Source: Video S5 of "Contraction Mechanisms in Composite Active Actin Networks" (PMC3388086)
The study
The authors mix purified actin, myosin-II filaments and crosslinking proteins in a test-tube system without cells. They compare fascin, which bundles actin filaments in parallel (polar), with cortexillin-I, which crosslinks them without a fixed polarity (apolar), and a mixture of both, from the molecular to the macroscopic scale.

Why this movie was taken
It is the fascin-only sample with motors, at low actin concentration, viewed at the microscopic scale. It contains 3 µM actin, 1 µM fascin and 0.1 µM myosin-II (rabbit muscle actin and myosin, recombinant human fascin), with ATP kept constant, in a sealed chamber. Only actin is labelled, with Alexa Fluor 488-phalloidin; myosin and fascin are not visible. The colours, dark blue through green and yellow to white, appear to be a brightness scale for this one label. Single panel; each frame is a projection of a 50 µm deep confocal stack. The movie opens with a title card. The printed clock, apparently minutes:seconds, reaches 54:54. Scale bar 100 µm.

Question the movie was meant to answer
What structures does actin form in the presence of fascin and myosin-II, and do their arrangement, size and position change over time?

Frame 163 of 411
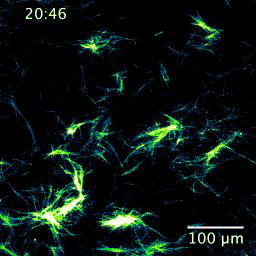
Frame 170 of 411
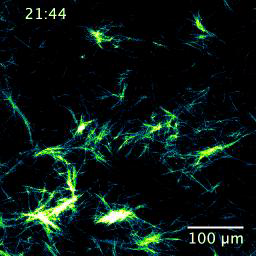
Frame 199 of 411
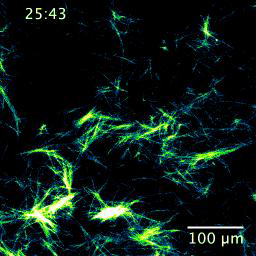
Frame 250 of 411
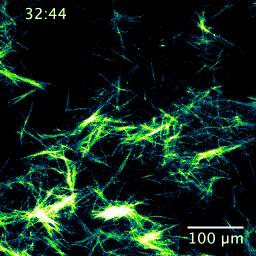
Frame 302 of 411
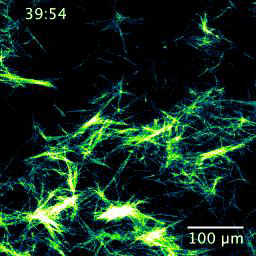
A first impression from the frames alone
Actin signal keeps rising for about 20 minutes, mainly after motion has slowed, then levels off. Seen: the notes' measurement gives a roughly twofold rise from 20:46 to about 43 min, then a plateau, while cluster positions barely change. The gain goes largely to regions that already hold actin; the dark upper region stays mostly dark. Known: phalloidin-stabilised actin has little turnover, and rearrangement within a fixed volume should not add much total signal. Inference: material enters the 50 µm imaged depth and is retained by existing clusters. Sedimentation alone should also fill the dark region more evenly, so selective capture, vertical contraction of an actin layer towards this plane, or lateral inflow are worth separating. Display saturation and contrast make the amount uncertain.

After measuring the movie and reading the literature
Nearly halted actin mesh keeps gaining bundles
In one movie of a cell-free mix of actin, fascin and myosin, the actin signal in view roughly doubled over about 20 minutes after the large clumps had nearly stopped moving, then levelled off, and some loose bundles were followed to places where signal then stayed higher, but where most of the added actin came from could not be tested.

What could not be tested comes first. There is no depth profile, no motor-free fascin movie, no second movie of this condition and no unscaled data. The source of the added actin and the part played by myosin therefore remain open.

What is seen: fascin ties actin into stiff bundles that myosin drags together. By about 25 minutes that large-scale motion has mostly slowed. The displayed actin signal nevertheless doubles between frames 180 and 325 and is then flat. Of 195 tiles, 129 gain, 62 hardly change and 4 lose. The trace has no step, and few pixels are saturated. A gain change is unlikely, although the isolated structures used as references behave differently from one another.

The first reader placed the gain mainly where actin already lay. That is wrong in part: bright cores take 2.5% of it and pixels more than 3 px from earlier structure take 61%, although gain falls with distance from structure. New mesh fills in beside and between clusters. Nor do all empty areas stay empty: 37 of 89 nearly dark tiles gain.

Do moving bundles add to it? I followed 59 moving objects. The end site gained more than matched sites in 42, but only 22 left a large increase. So some bundles do come to rest and stay. Large increases were as common far from the network, 10 of 27, as near it, 12 of 32, so selective capture by clusters is not supported. Patchy settling explains this equally well.

Moving objects become rare as the rise ends. I first read this as exhaustion of supply. The raw correlation of 0.85 disappears once the shared time trend is removed, so exhaustion is a coincidence in time, not a demonstrated cause. Visible moving signal at the start is under a fifth of the later gain; entry from outside the slab is an inference that fails if dim haze below the display floor supplied it. Track starts favour neither depth nor edges.

Cortexillin and composite movies lose signal over the same period, but bleaching or loss from the slab could explain that.

The source paper describes clusters forming from bundles; Fig. 3, S2, S3 and S4 give no intensity curve or late plateau. The nearest paper, PMC3162599, already reports that at high ATP material accumulates in large crosslinked structures, and this movie uses 1 mM ATP. What remains is one movie's late timing, location and plateau: real on screen, modest, and without a shown cause.

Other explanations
1. Settling of bundles into a slab near the coverslip with patchy sticking: about 40%, overlaps the main account. For: retention away from clusters equals that near them, 37 of 89 nearly empty tiles gain, and relative gain is largest in dim tiles. Against simple uniform rain: 52 of 89 nearly empty tiles do not gain more than 5 units, and gain falls with distance from structure. Slab height in the chamber is not given in the passages read.
2. Growth, bundling or labelling in place from material below the display floor: about 25%. For: ramps fit patches as well as steps; uniform early haze fades below the floor. Against: visible arrivals and the 42 of 59 end sites.
3. Vertical contraction of a thicker network: about 15%, untested. Known in a related gel, but there vertical contraction is nearly complete before lateral contraction.
4. Lateral inflow: seen at the left edge, not dominant. Gain from edge to centre is 16, 16, 14, 22; 21% of 186 tracks start within 15 px of an edge, against 22% of area. Only 11% of tracks start in dark interior, against 28% of area, so that test gives no positive support for entry from z either.
5. Gain or display change: about 5%. No step, and 62 of 195 tiles stay within 5 units. The internal references are imperfect: the top-centre star fell 21.6 to about 13 (frames 180-320), a small dot fell 35 to 20 (frames 199-322), but the top-right star doubled, 15 to 31.
6. Focus drift: under 10%; not tested beyond the absence of joint blurring in the frames viewed.

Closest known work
Nearest: PMC3162599 (opened), same group and proteins. At high ATP (0.5-2 mM), large highly crosslinked structures cannot be disrupted, so material moves from small to large structures and accumulates in clusters. This movie uses 1 mM ATP with regeneration, so accumulation is expected. Differs: 1 µM actin, 2D view, and connectivity falls there. Left as new: gain that goes on after large motion has slowed, mostly outside bright cores, with a plateau at about 43 min. I read passages, not the whole paper.
PMC6018151 (opened by keyword): fascin-myosin-actin gel contracting vertically before laterally; denser, connected gel.
PMC3388086 (source): clusters formed from single bundles.
Not readable: the group's 'Structure formation in active networks' (source reference 2), absent from the search; it may hold growth curves.
PMC9119625 and PMC5067607: search results only.

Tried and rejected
Supply-limited rate: raw correlation 0.85 vanishes after detrending or differencing, and the rate is low at the highest object number. Cluster-selective retention: 12 of 32 near against 10 of 27 far, no difference. Step-like arrival: 50% of 304 patches. Track start positions: no sign of z or lateral entry. Unregistered object counts are affected by drift. S3 and S7 fade, so they do not calibrate this movie. Exact-duplicate check: only title-card frames 2-12 are listed as repeats.

